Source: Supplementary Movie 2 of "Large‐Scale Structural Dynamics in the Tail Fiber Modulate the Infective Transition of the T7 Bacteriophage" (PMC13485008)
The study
The authors examine the structure and movements of T7 tail fibers, which the phage uses to recognise its E. coli host, using atomic force microscopy (AFM), simulation and X-ray scattering. Each fiber is a trimer of the protein gp17, about 40 nm long and known to be L-shaped, with a thinner, longer proximal section (tail-tube side) and a thicker, shorter distal section joined at a kink.

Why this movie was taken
Still AFM images give only snapshots, so single fibers were followed over time by high-speed AFM. Recombinant fibers, purified without phage or tail tube, were adsorbed on APTES-coated mica and scanned in diluted PBS. There are no cells and no fluorescent labels. Colour is height, from black (0) to white (5 nm). Single panel, about 80 × 80 nm, about 10 frames per second; printed clock 0.0 to 41.9 s. Scale bar 20 nm. The paper does not identify the small spots around the fiber.

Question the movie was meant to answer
Does the shape of a single surface-adsorbed fiber change over time, and if so where, how much and how fast?

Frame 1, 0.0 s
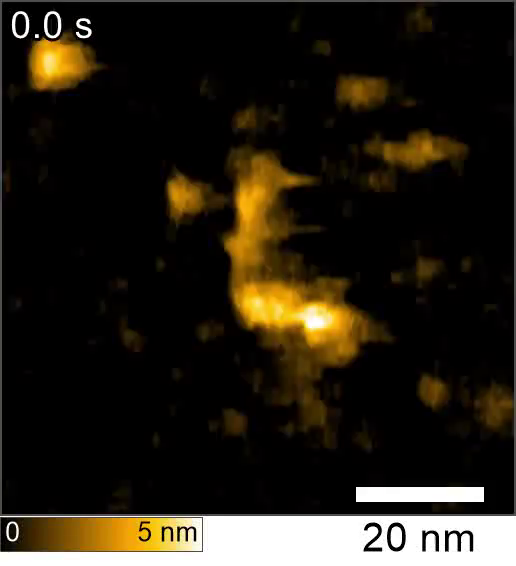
Each T7 virion carries six tail fibers, trimers of gp17 whose N-terminal ends anchor to the tail and whose C-terminal tips recognise lipopolysaccharide on *E. coli*. In other work, fibers have been described both bound to the capsid and released onto the cell. How they serve the search is debated: they may walk the phage over the surface, or the phage may roll first and the fibers then steady it [PMC9569847]. Either way the fibers must reorient, at the tail attachment or by flexing along their own length. Here the fiber has neither tail nor host, so only thermal motion, restrained by the positively charged APTES surface and perhaps nudged by the scanning tip, can reshape it. The movie asks whether the protein itself bends, and where.

At the start the fiber lies in its L conformation, with the two sections meeting at a kink somewhat wider than a right angle. The slimmer section, probably proximal, runs roughly 22 nm; it is lowest beside the kink, at about 2 nm, and rises to about 3.5 nm near its outer end. The bulkier section, about 20 nm long, rises to nearly 5 nm at a knob in its outer half, consistent with the compact globular domains known at the gp17 C-terminus. Faint material beside this distal section could be a loosely held, moving part or unrelated adsorbate. A single frame cannot show whether the kink is rigid or a hinge.

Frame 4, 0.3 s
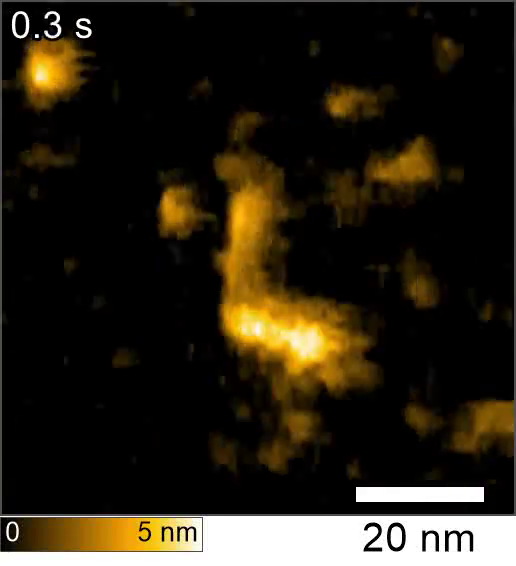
The fiber keeps its L conformation, and any flexing at the kink so far is small. The distal section lies nearly square to the slimmer arm at 0.1 s and slants away from it again by 0.3 s, a swing of perhaps 10° that reverses almost at once. This could be thermal jitter of a hinge, but motion during the line-by-line scan can also skew a section this way, so it is not yet a clear conformational change. The roughly 3 nm shift of the fiber is shared by neighbouring adsorbates, so it is drift rather than crawling.

The distal section now shows two high domains, one beside the kink and one farther out, so the earlier single knob was incomplete. They stay about 9 nm apart, suggesting that this part moves as a fairly stiff unit; earlier electron microscopy also described a nodular distal half. The outer tip and the material beside it are less sharply defined, probably because they are held more loosely.

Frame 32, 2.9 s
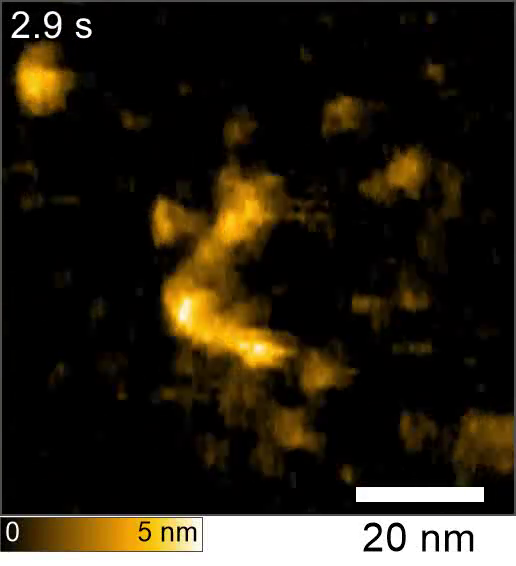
The fiber holds its L up to 2.7 s, then changes shape between one scan and the next, within about 0.14 s, the first clear conformational change. The kink moves sideways by roughly 9 nm relative to the neighbouring adsorbates, so drift cannot explain it. The proximal arm's outer end stays nearly in place, probably held by the APTES surface, while the arm swings about 30° around it. The distal section slides with the kink but turns only about 10°, so the angle between the two closes from just over 100° to about 80–90°.

This unequal turning favours a flexible kink. A long hold followed by a quick jump would fit surface contacts that release and let thermal motion reset the hinge, though a push from the scanning tip is possible.

The distal high points now lie about 13 nm apart, against 9 nm before, which weakens my stiff-unit reading unless different domains now stand uppermost. The low patch beyond the distal tip could be its loosely held end or adsorbate left behind.

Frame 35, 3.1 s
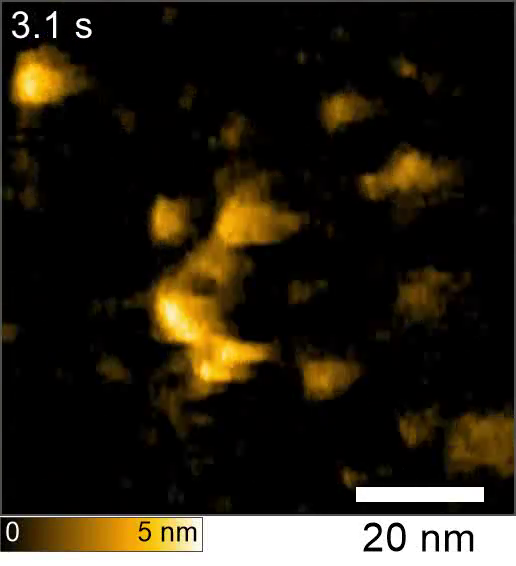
The fiber is flexing again, this time mostly through its distal section. Over about 0.2 s the proximal arm turns less than 10° and the kink shifts only about 2 nm, while the distal section's outer half swings roughly 20° away from the arm. The kink angle therefore reopens from about 80–85° to roughly 100°. Neighbouring adsorbates stay in place, so this is a real change of shape, and having either section move while the other holds supports a hinge at or near the kink.

The distal tip probably kept moving during the scan. It now looks split, although scanner trailing, also seen on the adsorbates, exaggerates the upper prong. The low spot just above the kink could be a thin or momentarily displaced stretch of the arm. The distal high points close from 13 nm to about 7 nm, then part to 10 nm, so their spacing is a poor gauge of stiffness.

The patch beyond the tip stays behind as the fiber withdraws, so it is more likely a separate adsorbate.

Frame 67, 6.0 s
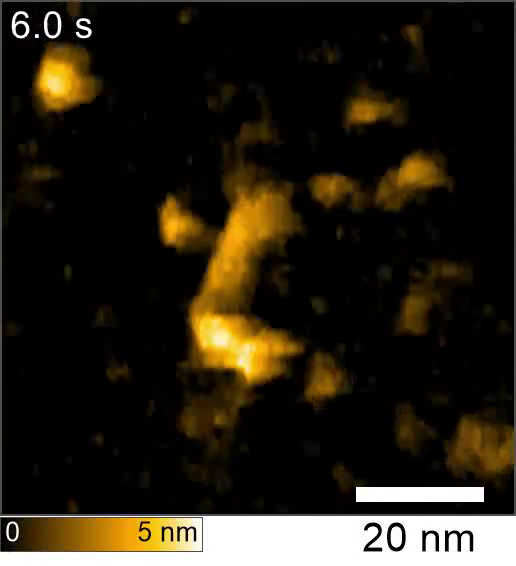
The fiber's hinge becomes its most restless so far, flapping between scans rather than settling into one shape, as expected of a soft hinge driven by thermal motion. With the arm nearly fixed, the distal section swings away until the angle is about 110–125° at 3.3–4.0 s, snaps back to about 90° at 4.1 s, and opens again to 110–120° at 5.1 s and 5.3–5.8 s, with brief closures between. At 5.9 s it points almost along the arm's line, but it is offset by motion during the scan. Throughout, its tip stands clear of the neighbouring adsorbate in nearly every scan, so the distal section may be swinging with little hold on the surface.

Between 5.9 and 6.0 s, a single scan, both sections turn the same way, the arm by roughly 10–20° and the distal section by 25° or more, leaving an angle near 100°. Allowing for scan drift, the kink moves back about 4 nm, against the direction of the 2.9 s jump. Weak, reversible APTES contacts probably permit this swing.

The proximal arm is continuous, but its stretch beside the kink stays only about 2 nm high while its outer end stands near 3.5 nm. That slim stretch is a standing feature of the arm, and the earlier notch in it was a brief exaggeration.

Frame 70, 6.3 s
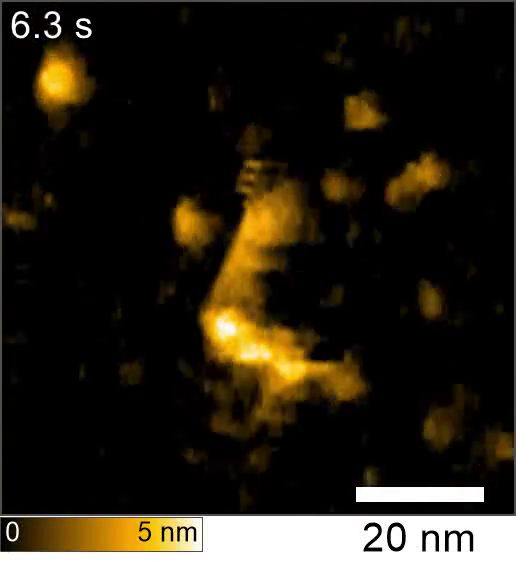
The distal section changes from a blunt, compact form to an extended one, while the hinge stays near 100°. Around 6.2 s this section is only about 13–15 nm long; by 6.3 s it shows three high domains in a row, spaced about 5–7 nm apart and spanning 17–18 nm from the kink. A row of domains fits the string of globules that earlier electron microscopy described in the distal half, and it corrects my two-domain count.

The trimer itself probably did not stretch by several nanometres in about 0.1 s. More likely its outer end had been lifted, tilted or moving under the scan and now lies flatter. The thin extension beyond it ends where a separate adsorbate sat at 6.2 s, so the tip has probably touched it rather than grown longer.

The proximal arm barely turns and keeps its turned-back lean from 6.0 s, so that reorientation was more than a one-frame skew. Its stretch beside the kink is as low as before, which fits a slender rod leading into the hinge; whether it is also more flexible cannot be read from height alone.

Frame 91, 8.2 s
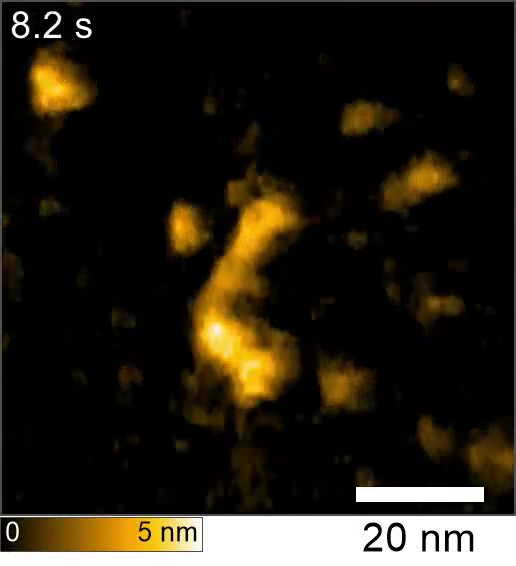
The fiber's distal section keeps flicking around the kink while the proximal arm turns only about 10° or less. The angle is about 100–110° at first. At 6.8 s the hinge appears almost straight, roughly 150°, with the distal section swung nearly into the arm's line; a scan later it is back toward 105°. Only about 10 nm of the section shows at 6.8 s, so it may also have tilted up or been caught moving. The angle then reads about 95–113°, seems to narrow sharply at 7.8 s and is near 110° at 8.2 s. These repeated returns fit a thermally driven hinge with weak surface contacts.

Twice more the distal section probably moved while being scanned: its outer half is offset by about 5 nm at 7.0 s, and at 7.8 s the fiber is broken at the kink, with the section displaced outward. Such jumps take less than one scan, about 0.14 s, but the 7.8 s angle is unreliable, and streaking there leaves a push from the scanning tip possible.

The distal tip meets the neighbouring adsorbate in about half of the scans and parts from it in the rest, including 8.2 s, so that contact is brief. The section again shows mainly two high domains, so my three-domain count was premature.

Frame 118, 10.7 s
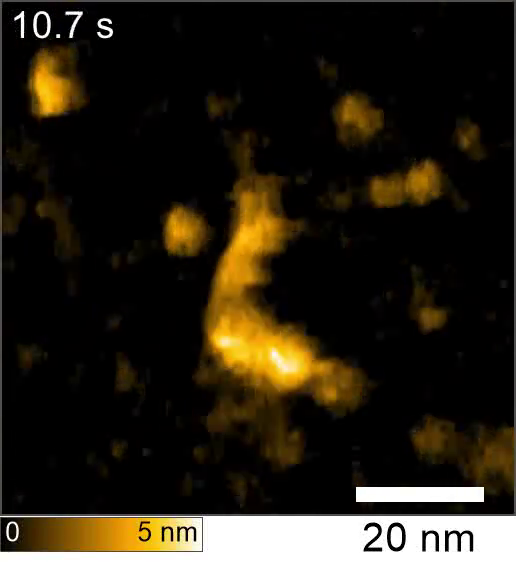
The fiber suffers one violent disturbance of its distal section, then keeps its hinge near its usual bend and finally reorients. At 8.4 s the distal section is in pieces: its inner part lies along the arm's line, a strip juts outward past the kink and another lies toward the tip. By the next scan, 8.5 s, the section is whole again, so it swung during the scan rather than broke. The angle then varies mostly between 95° and 110°, which suggests a favoured range of bends rather than free swivelling. Between 10.5 and 10.7 s both sections turn the same way by roughly 10–15° and the kink draws back about 3 nm, so the L reorients with little bending, probably as surface contacts slip. With the step at 6.0 s, the arm has now regained a little over half of its 2.9 s swing.

The distal section remains the livelier part: at 9.4 s its outer half is split into offset strips, and at 9.9 s its edge is ragged, as expected if it moved during the scan. Its tip touches the neighbouring adsorbate in somewhat more than half of the scans, including 10.7 s. The adsorbate stays put, so any binding is weak.

The proximal arm is unchanged in form, slim and about 2 nm high beside the kink, with a thicker outer end.

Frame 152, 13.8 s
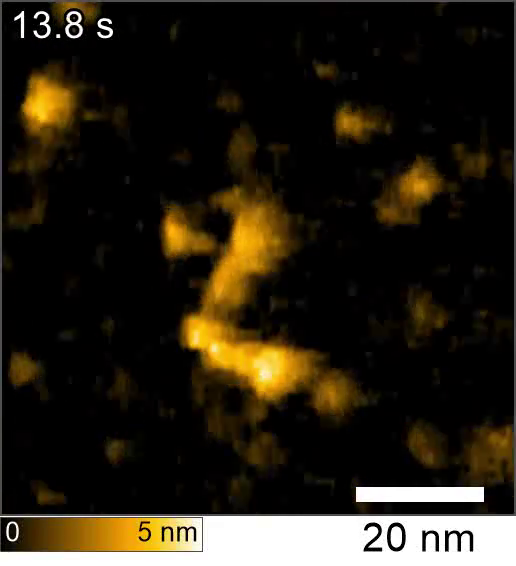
The fiber holds a favoured bend for most of 3 s, interrupted once, then folds tighter at its hinge. The angle stays roughly between 95° and 105° up to 13.7 s, then closes within one scan to about 85–90° at 13.8 s as the arm leans a little and the distal section swings back toward it by a few degrees. The kink juts outward by some 2 nm while the adsorbates beside it barely move, so drift does not explain the change.

The interruption comes at 11.9 s, when the distal section is cut into two slabs, one pointing toward the tip and the other displaced outward past the kink. It is whole again one scan later, so it probably swung out and back during the scan.

The 13.8 s posture resembles that at 2.9 s, with high points again near 13 nm apart, up from about 8 nm at 13.3 s. The recurrence hints at a revisited bend, though one frame cannot show that it is stable. The slimmer, longer-looking distal section probably lies or rolls differently on the APTES rather than stretching.

The join between arm and kink is offset, which a shift partway through the scan could exaggerate. The distal tip now touches its neighbouring adsorbate in nearly every scan, a more lasting contact than before, yet it parts at 11.9 s.

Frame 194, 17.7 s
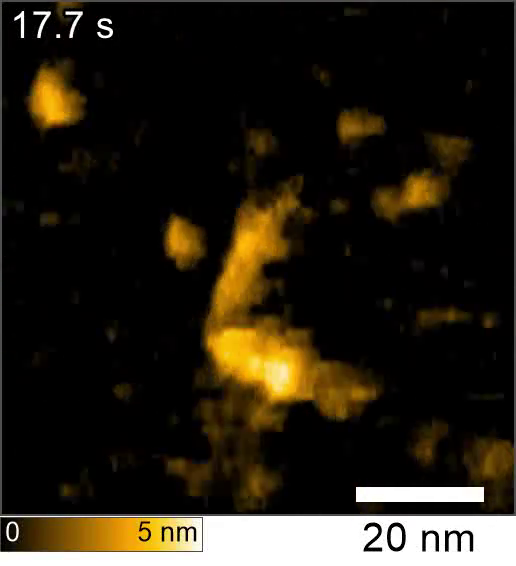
The fiber springs back from its tight fold and again fluctuates around its usual bend, so the 13.8 s posture was a one-scan excursion rather than a stable second state. The kink reopens from about 85–90° to nearly 110° by 14.0 s, stands near 115° at 14.4 s, then varies between about 95° and 110° through 17.7 s. The bulge at the kink retracts by about 3 nm relative to nearby adsorbates, and the distal high points return to about 8–9 nm apart. A shallow preference for this bend, set by the hinge and perhaps helped by APTES contacts, would explain the repeated recovery.

The distal section still does much of the turning. Its outer half is offset at 16.3 s, probably because it moved during the scan. Its tip parts from the neighbouring adsorbate at 14.0–14.1 s and 16.2 s but touches it in most other scans. The proximal arm bows slightly near the kink at 14.4 s, so bending may spread into its inner stretch, though scan skew could mimic this. Its outer end looks ragged at 17.7 s, consistent with loose attachment.

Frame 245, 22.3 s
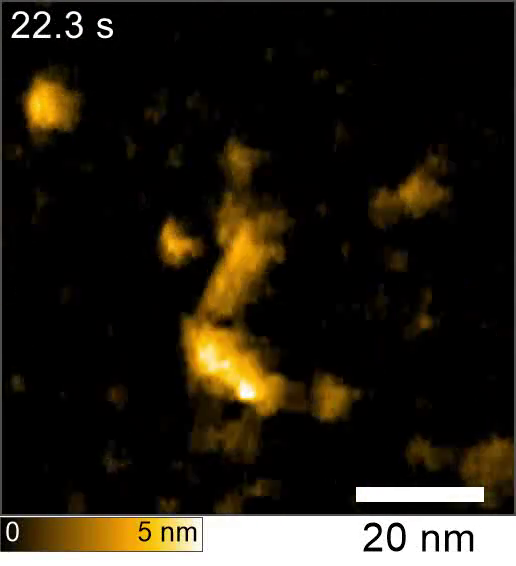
The fiber keeps its hinge near its favoured bend while the whole L shifts on the surface. The angle stays roughly 95–110° throughout, with only small swings up to 22.2 s. In the next scan, at 22.3 s, both sections have turned the same way by about 10°, and the kink has moved outward some 2–3 nm relative to nearby adsorbates. At 13.8 s a similar outward step came with a tighter fold, but here the angle barely changes, so kink displacement alone does not report bending. Slipping APTES contacts near the kink probably allow it.

The join between arm and kink is offset at 22.3 s. The arm also curves gently at 20.7-21.5 s, without a break, which supports some bending in its inner stretch. A step at the join at 19.9 s probably reflects motion during the scan.

The distal tip touches its neighbouring adsorbate in every scan up to 22.2 s, then at 22.3 s withdraws, leaving a clear gap of several nanometres with at most faint material in it. Their contact is longer-lived than before but still reversible.

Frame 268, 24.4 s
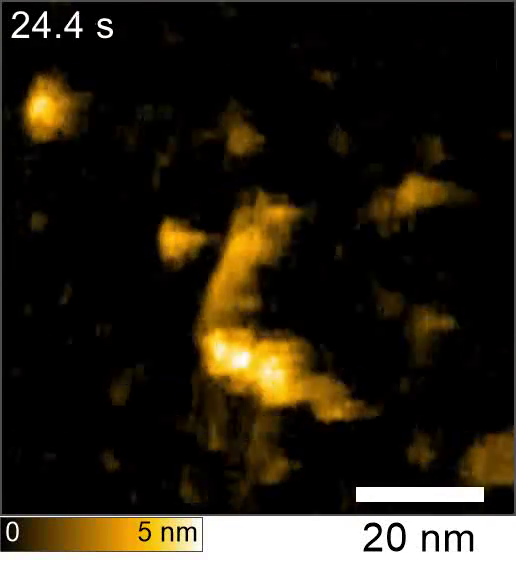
The fiber recovers from its outward step within about 0.3 s and, apart from one disturbance, then holds a bend near its favoured angle. By 22.6 s the kink has moved back about 2 nm relative to nearby adsorbates and the distal section has turned toward the arm; the angle then stays roughly 95–110°. The 22.3 s posture was therefore a brief excursion, and the fiber probably fell back onto its earlier APTES contacts.

At 23.1 s the distal section is again caught in pieces, its inner part swung outward in the arm's direction and a strip left pointing toward the tip. One scan later, at about 23.3 s, it is whole and back in place. Such fast out-and-back swings recur even while the average bend is steady.

The broken, offset join has gone, so motion during the scan probably exaggerated it. The arm runs continuously into the kink, curving gently through its inner stretch in frame after frame, which strengthens the case that bending is shared between the kink and the adjoining proximal stretch.

The distal tip meets its neighbouring adsorbate again by 22.6 s and still touches it at 24.4 s. Counting that adsorbate would make the fiber about 50 nm long, too long for gp17, so it is probably separate. Its weak hold may help steady the distal section.

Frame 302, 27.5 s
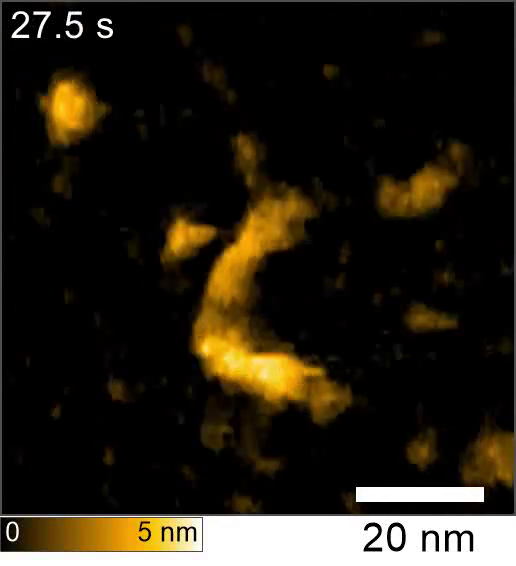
The fiber holds its favoured bend throughout this interval. Up to 27.4 s the hinge stays within its usual range, about 100–113°, with no lasting swing of either section. By 27.5 s the arm's outer half leans away from the kink, so the fiber looks more like a smooth arc than a sharp L. The adsorbates argue against real bending here: those level with and above the arm's outer end have shifted the same way by about 1.5–3 nm while the one beside the distal tip has not, so the field slid during this scan and skewed the fiber. The arm's usual gentle curve near the kink was already present before this slip and remains the better evidence for compliance there.

The distal section remains mobile. Its edge is ragged at 27.0 s, and its two high points merge into a ridge by 27.5 s, probably through small rolls or tilts. Its tip meets the neighbouring adsorbate in nearly every scan, while another small adsorbate now appears to touch the arm's outer end; neither contact visibly locks the fiber.

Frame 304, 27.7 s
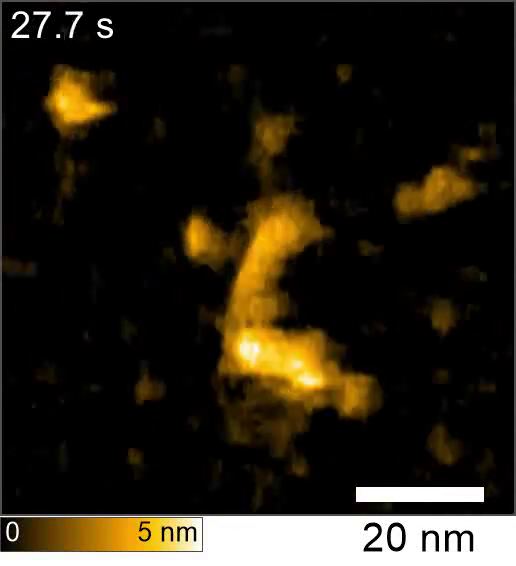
The fiber looks like a sharper L again within about 0.2 s, so the 27.5 s arc was mainly skew from the surface sliding under the scan. The slide is now complete: the kink has moved about 4–5 nm, and the adsorbates above the fiber, beside the arm and beside the distal tip have moved by a similar amount since 27.4 s. The arm stands about as it did before the slide, and the hinge reads about 100–105°, within its usual range. The arm still curves without a break, so compliance along its inner stretch remains plausible.

The distal section changes more. The ridge resolves again into two high domains about 10 nm apart, the one beside the kink now near 5 nm, and the section looks broader. It probably rolled or tilted rather than changed its fold. Beneath it lies a wider low patch with an abrupt edge along the scan direction, perhaps from motion or poor tip tracking mid-scan, though loosely held adsorbate was already faint there. The distal tip keeps its contact with the adsorbate.

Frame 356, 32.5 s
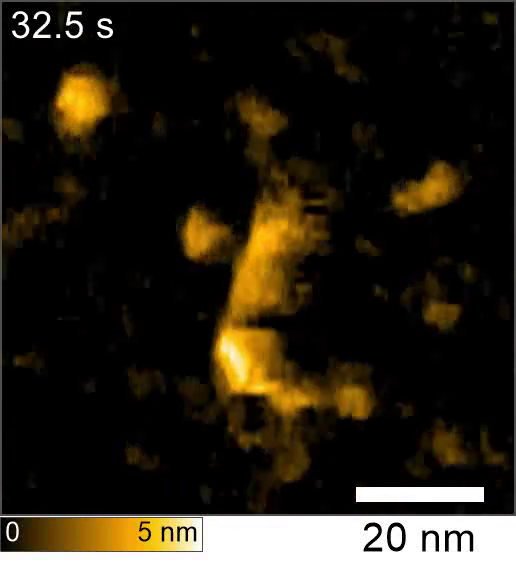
The fiber keeps its favoured bend for about 4 s, then its distal section changes abruptly. Through 31.6 s the hinge mostly stays near 95–110°, with brief openings to about 115°. The distal section's relief still shifts from scan to scan: its inner domain is lower at 30.8 and 31.6 s while the outer one stays near 5 nm, consistent with rolling or tilting on the APTES or with uneven tip tracking.

By 32.5 s this pattern is reversed. The high part is a compact block about 10 nm long, with a steep ridge beside the kink turned toward the arm's line, and only a low strand reaches the neighbouring adsorbate. The inner half has probably swung outward or tipped up, while the rest moved under the scan. Unfolding is unlikely so quickly, and the block's straight edge at the break from the arm points to a mid-scan jump, so I would not read a hinge angle here.

The stretch of arm beside the kink remains as low as it has been throughout, about 2 nm, as expected of a slender rod. The arm straightens by 32.5 s, so its curve is not fixed, and its ragged outer end fits loose attachment.

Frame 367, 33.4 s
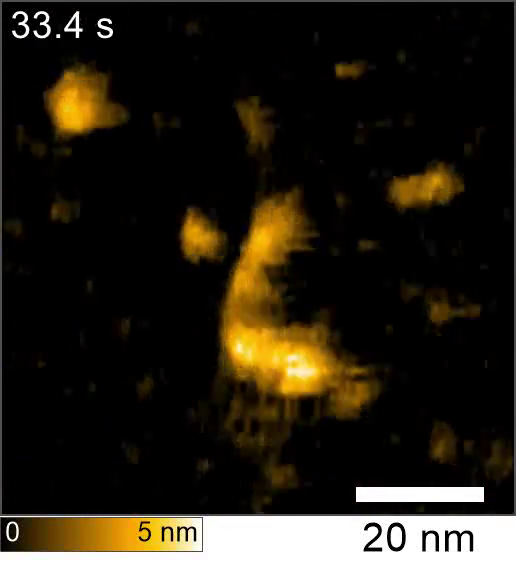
The fiber's distal section recovers from its abrupt displacement within about 0.1 s, so the compact block at 32.5 s was a brief swing or tilt, probably exaggerated by motion during the scan. By 32.6 s two high domains lie in a row again, roughly 8–10 nm apart, and the same pair returns after each disturbance. That argues against unfolding and supports a folded distal section moving largely as a unit.

The hinge then fluctuates within its usual range. It stands near 115° at 32.6–32.7 s, narrows to roughly 95–105° by 32.9 s and is near 100° at 33.4 s, mostly through the distal section turning toward the arm. At 33.0 s this section is split into offset strips, probably another jump mid-scan, but it is whole again by the next scan.

The proximal arm regains its gentle curve, with its inner stretch slim and low, consistent with compliance extending beyond the kink. The distal tip parts from its neighbouring adsorbate at 32.9 s, then touches it again, so the hold remains weak.

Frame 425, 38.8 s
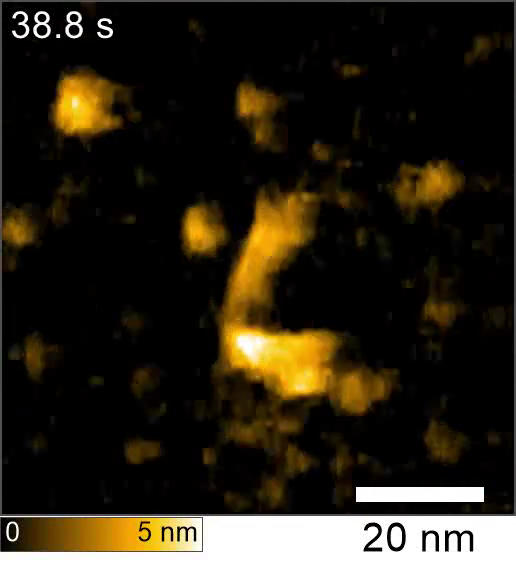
The fiber keeps its overall bend while its distal section goes on swinging and tilting, so the proximal arm and kink act as a steadier base. The arm turns only by about 5-10° and the kink stays near its place among the adsorbates. Where it can be read, the hinge lies mostly between about 95° and 110°, near the upper end at 37.8 s and near 95–100° at 38.8 s.

The distal section is caught out of place several times. The largest disturbance comes early, at 33.7 s, when only a stub about 10 nm long, turned outward, and detached streaks remain; the whole section is back one scan later. Its outer half is streaked at 34.4 s, cut to a wedge at 36.0 s and smeared low at 36.7 s. Each time its two domains return, about 10 nm apart by 38.8 s, which again fits a folded unit. The outer domain stands highest at 35.2 and 37.0 s, but the inner one does at 38.8 s, when the section also looks broader, so it may have rolled or tilted.

The stretch of arm beside the kink stays low throughout, as a slender rod leading into the hinge would. The tip's neighbouring adsorbate holds its place as the section moves, so it remains a separate, weak contact, lost mainly during the disturbances.

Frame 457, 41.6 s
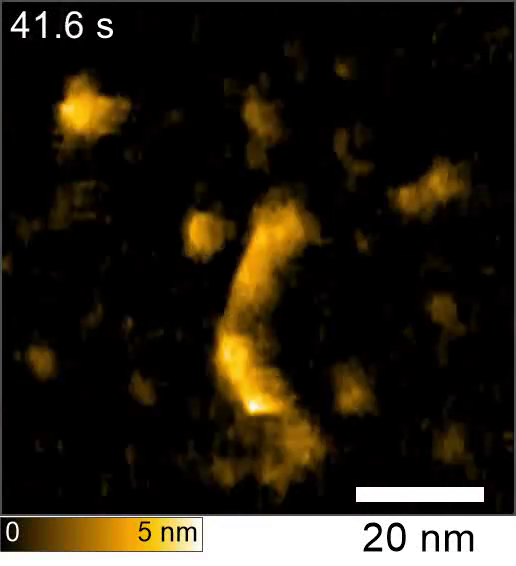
The fiber opens its hinge wide, mainly by swinging its distal section, the largest well-resolved opening since the shortened, nearly straight shape at 6.8 s. Up to 41.4 s the kink stays within its usual range. It reads about 110–118° at 41.5 s, and one scan later the distal section has turned a further 20° away from the arm and the angle reaches about 130°, while the arm turns less than 10° and the kink moves about 2 nm. Rotation there fits a flexible joint rather than sliding of the whole fiber.

The distal tip kept its contact with the neighbouring adsorbate until 41.5 s. That adsorbate now stands alone in its old place, several nanometres away, which confirms that it is not part of gp17. Release and wide opening fall in the same scan, so the movie cannot show whether losing this weak restraint freed the section or the swing pulled the tip away; a push from the scanning tip is also possible.

The high part ends abruptly along the scan direction, above a low, diffuse patch. The outer half probably moved mid-scan, so the angle is approximate and a single frame cannot show a stable open state.

